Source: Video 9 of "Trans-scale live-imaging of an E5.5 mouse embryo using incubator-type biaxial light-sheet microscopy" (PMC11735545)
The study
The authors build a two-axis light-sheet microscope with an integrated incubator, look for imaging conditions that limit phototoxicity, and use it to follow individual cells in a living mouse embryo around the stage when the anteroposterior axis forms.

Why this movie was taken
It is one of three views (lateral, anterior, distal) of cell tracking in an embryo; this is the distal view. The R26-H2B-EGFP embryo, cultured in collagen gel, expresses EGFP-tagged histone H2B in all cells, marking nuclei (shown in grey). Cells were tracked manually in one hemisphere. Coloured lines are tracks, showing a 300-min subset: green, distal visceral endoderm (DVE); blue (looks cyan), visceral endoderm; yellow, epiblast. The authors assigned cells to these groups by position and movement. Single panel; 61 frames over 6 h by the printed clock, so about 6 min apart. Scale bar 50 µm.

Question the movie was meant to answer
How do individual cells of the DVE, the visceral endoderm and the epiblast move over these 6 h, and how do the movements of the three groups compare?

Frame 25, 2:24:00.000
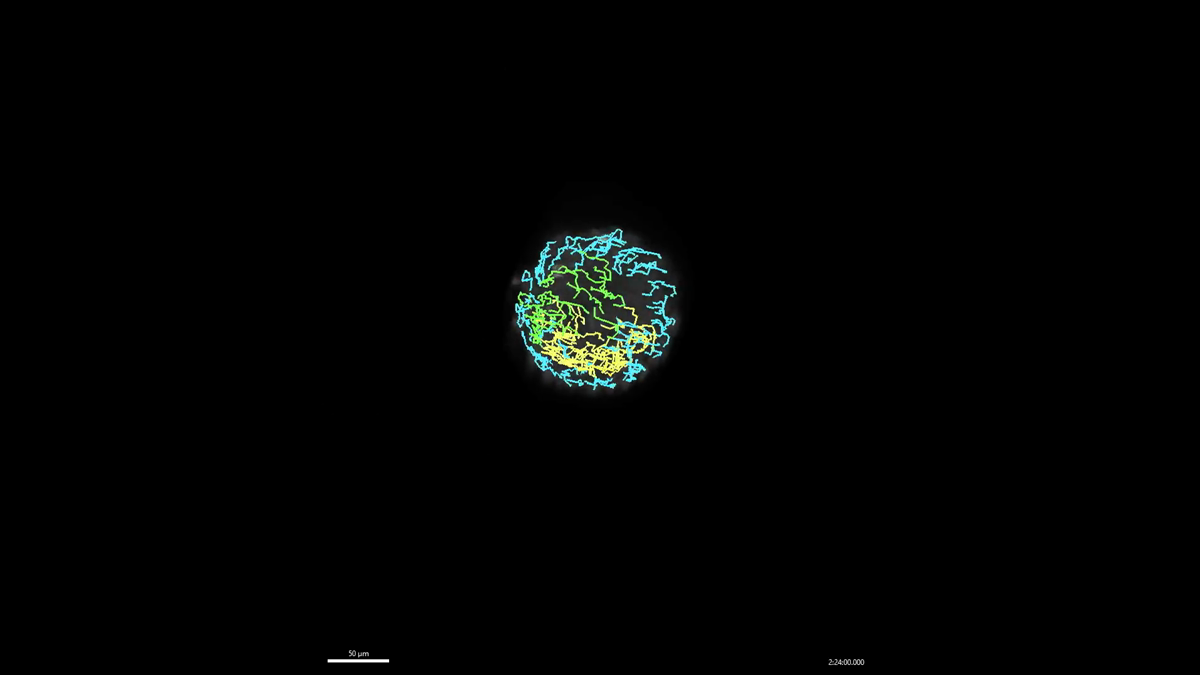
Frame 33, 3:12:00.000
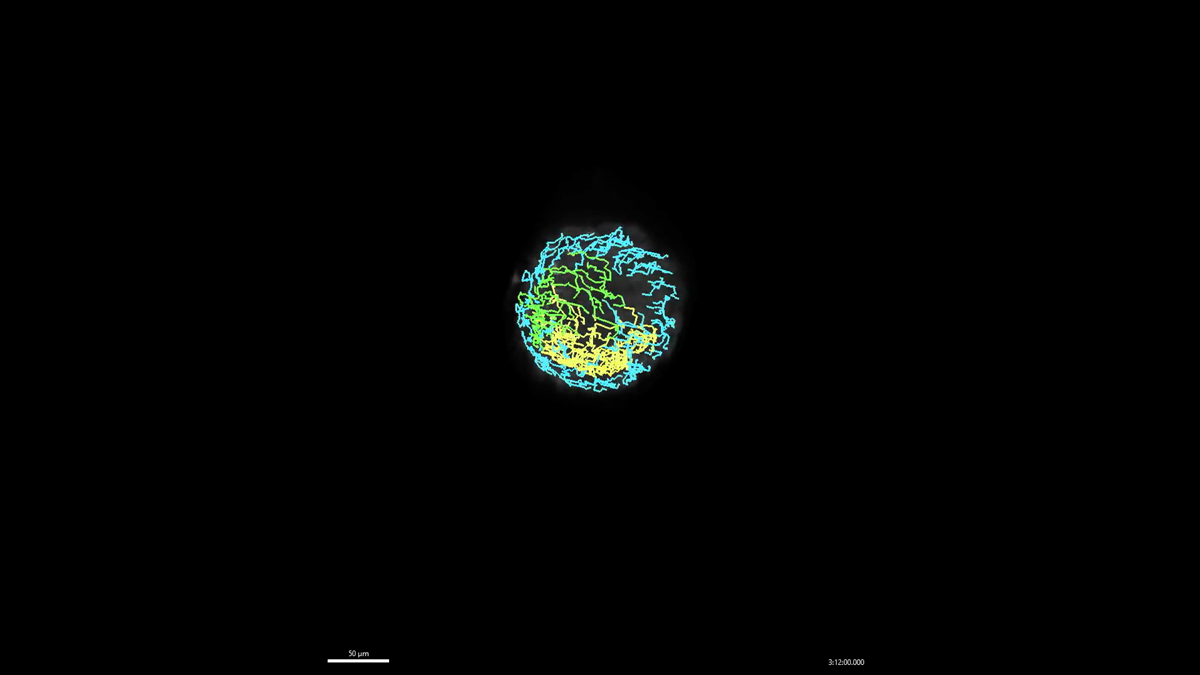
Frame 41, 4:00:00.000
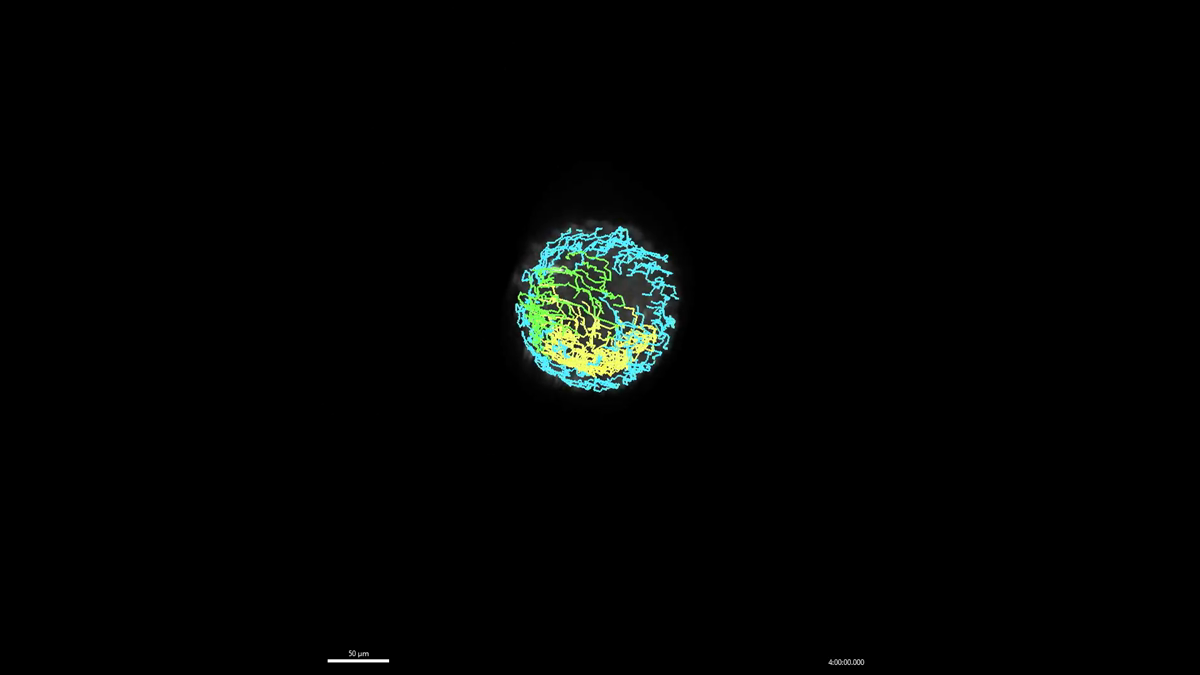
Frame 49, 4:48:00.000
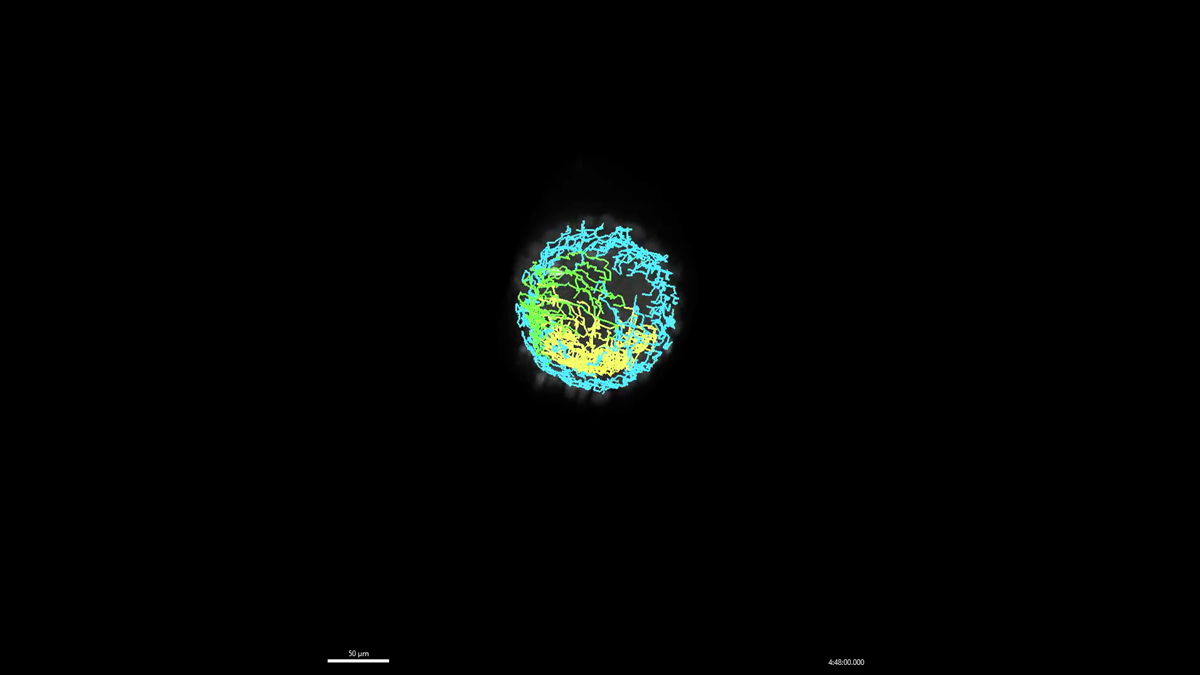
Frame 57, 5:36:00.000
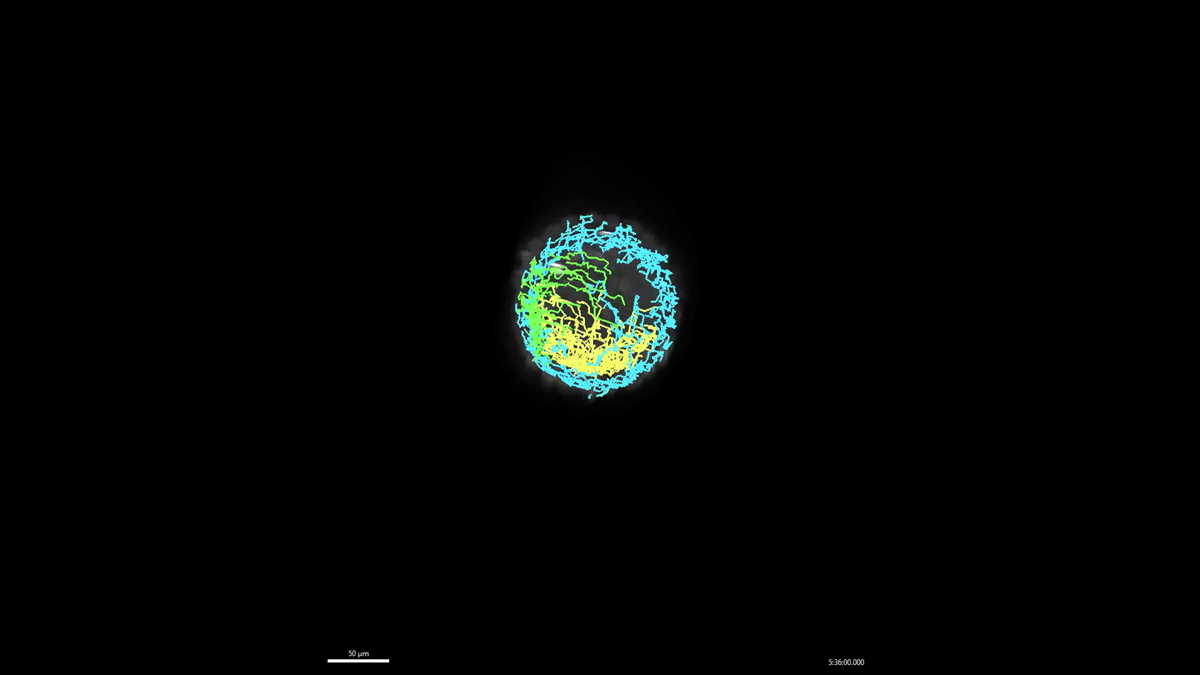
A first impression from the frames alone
Two visceral endoderm cells enter the DVE's wake one after the other, about 90 min apart, and stay. In the frames, one visceral endoderm path lengthens toward the distal tip from about 2:30-3:12, directly behind the last DVE path. A second follows beside it from about 4:12-4:36. Neither returns. Other work shows that the DVE moves within a continuous epithelium, so something must cover the space it leaves. Inference: cells enter singly and in bursts, perhaps one for each space opened, rather than as an advancing sheet. They could be pulled by DVE neighbours, pushed from behind, or moving actively. They may also be the source of the endoderm that covers the distal tip after the DVE leaves.

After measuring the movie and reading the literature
Two endoderm cells trail the departing DVE
In one mouse embryo, two hand-drawn tracks of ordinary visceral endoderm cells extend toward the tip behind the departing DVE, but they start about half an hour apart rather than 90 minutes, and the movie cannot show whether the cells enter singly or as the edge of a rearranging sheet.

When the distal visceral endoderm (DVE) leaves the tip of the mouse embryo, something must cover the tip, since the endoderm is known to stay continuous. The first reader saw two ordinary visceral endoderm (VE) cells enter that wake singly, about 90 minutes apart, and inferred entry cell by cell.

Missing tests come first. There is no 3D retracking, membrane label, DVE reporter or perturbation, and rotation was not subtracted. Cause and mode of entry are therefore untested.

Both named tracks (2 of 2, one embryo) are there. The first waits near the rearmost DVE path, then moves tipward from 2:24 to 3:18, after that DVE cell has gone, and continues anterior until about 5:00: net 43 px, about 35 µm nominal. The second moves at 3:00-3:18, near 3:54 and at 4:30: net 27 px. The outline centroid shifts only about 4 px.

The timing claim fails. Onsets are about half an hour apart, the runs overlap at 3:00-3:18, and both tracks lengthen in the same interval at 4:30. The reader compared the first track's first run with the second track's last. Hops are near the raw z-step of 5 µm, so 'bursts' may be localisation noise. More VE strokes and a side branch, possibly a sister cell, join at about 4:00-5:00.

Singly or as a sheet? The evidence is split. In the lateral view of the same tracks, posterior-distal VE segments pointed distally early (18 of 24, then 18 of 23), but anterior VE did so too at first (13 of 17), so growth or drift contributes. During the first cell's run only 7 of 18 pointed distally and the mean was not anterior, against a group advance. Later, at 3:12-4:06, the region shifted anterior with the DVE (29 segments), though these may include the two cells themselves. Posterior-proximal VE then moved proximally. End-on projection and one-hemisphere tracking also make tip cells look solitary. In figures of the other two embryos, late VE tracks again approach the tip, by eye.

The source paper plots these tracks in Fig 5D and infers passive VE displacement; it does not describe tip entry or its order. Earlier work reports neighbour exchange and intercalation and continued migration from the tip.

My reading, about 50%, is local rearrangement of a continuous endoderm behind the DVE, with these two cells at its edge; single-cell entry keeps about 20%. What remains new is the timing of two tracks in one embryo.

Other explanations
(a) Single-cell entry, one per opened space: about 20%. For: P1 leaves after the last DVE track, and its neighbours' average shows no tipward flow in f23-32 (7 of 18). Against: P2 starts about 30 min later, both move together at f31-34 and f46, more VE strokes join, one hemisphere only was tracked, and end-on projection hides flank motion; the coupling to a space was not measured. (b) Class or identity error in manual tracks: about 12%; classes were assigned by position and movement, so a trailing DVE cell could be coloured VE; not testable without a reporter. (c) Whole-embryo drift, rotation or hiccup: about 8%. For: joint hop at f46; hiccups named for this embryo at 2:12 and 3:24. Against: centroid moves about 4 px, the median VE segment at f46 is about (0.1,0.9) px (n=6, so weak), and no arrow near 4:30 is visible in Fig 5H. Rotation untested. (d) Division or pushing as the main cause: about 10%. A branch on P2 at f42-44 could be a sister cell but follows P2's first run; posterior divisions as a push are untested. Separate from these: the single-frame 'bursts' are likely z-step or click noise (about 60%), since hops near 6-8 px match the z spacing; this does not explain the net 43 and 27 px.

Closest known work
Nearest: PMC11735545 (source, opened): same tracks plotted in Fig 5D and passive VE displacement stated; what is left is only the order and timing of tip entry behind the rear DVE cell. PMC3042994 (Trichas 2011, opened passages): 46 epiblast-covering VE cells tracked in 4 embryos, including non-Hex cells, with neighbour exchange in an intact epithelium; no refilling of the tip in the passages read. PMC3274502 (Trichas 2012, opened passages): intercalation of AVE and other VE cells in a continuous sheet. PMC2914637 (Migeotte 2010, opened passages): collective migration, neighbour exchange, previously hidden cells intercalating. PMC11511681 (Thowfeequ 2024, opened passages): tip cells keep migrating anteriorly and later arrivals replace earlier AVE cells; marker based. PMC6553843 (Antonica 2019, opened passages): AVE speeds up after posterior VE division. PMC4216468 (Stower review, opened passages): passive lateral displacement after arrival. Takaoka 2011 was seen only as a citation.

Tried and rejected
My first version called this group movement at 75%; rereading a check showed 7 of 18 distal segments during P1's run, so it was narrowed. Segment flow is sparse, may repeat the same cell, and uses only newly coloured pixels, so counts are of segments, not cells. The 12 cyan components at f12 mix tracks and fragments and are not a cell count. Yellow/green classes overlap in crowded areas, so green at x>630 was ignored. First crop missed the tip. Raw nuclei at the tip are too blurred to retrack in the distal rendering. Videos 1-6 were not opened: no tracks are drawn on them. Searches 34 and 35 found no dedicated study of VE refilling the tip.

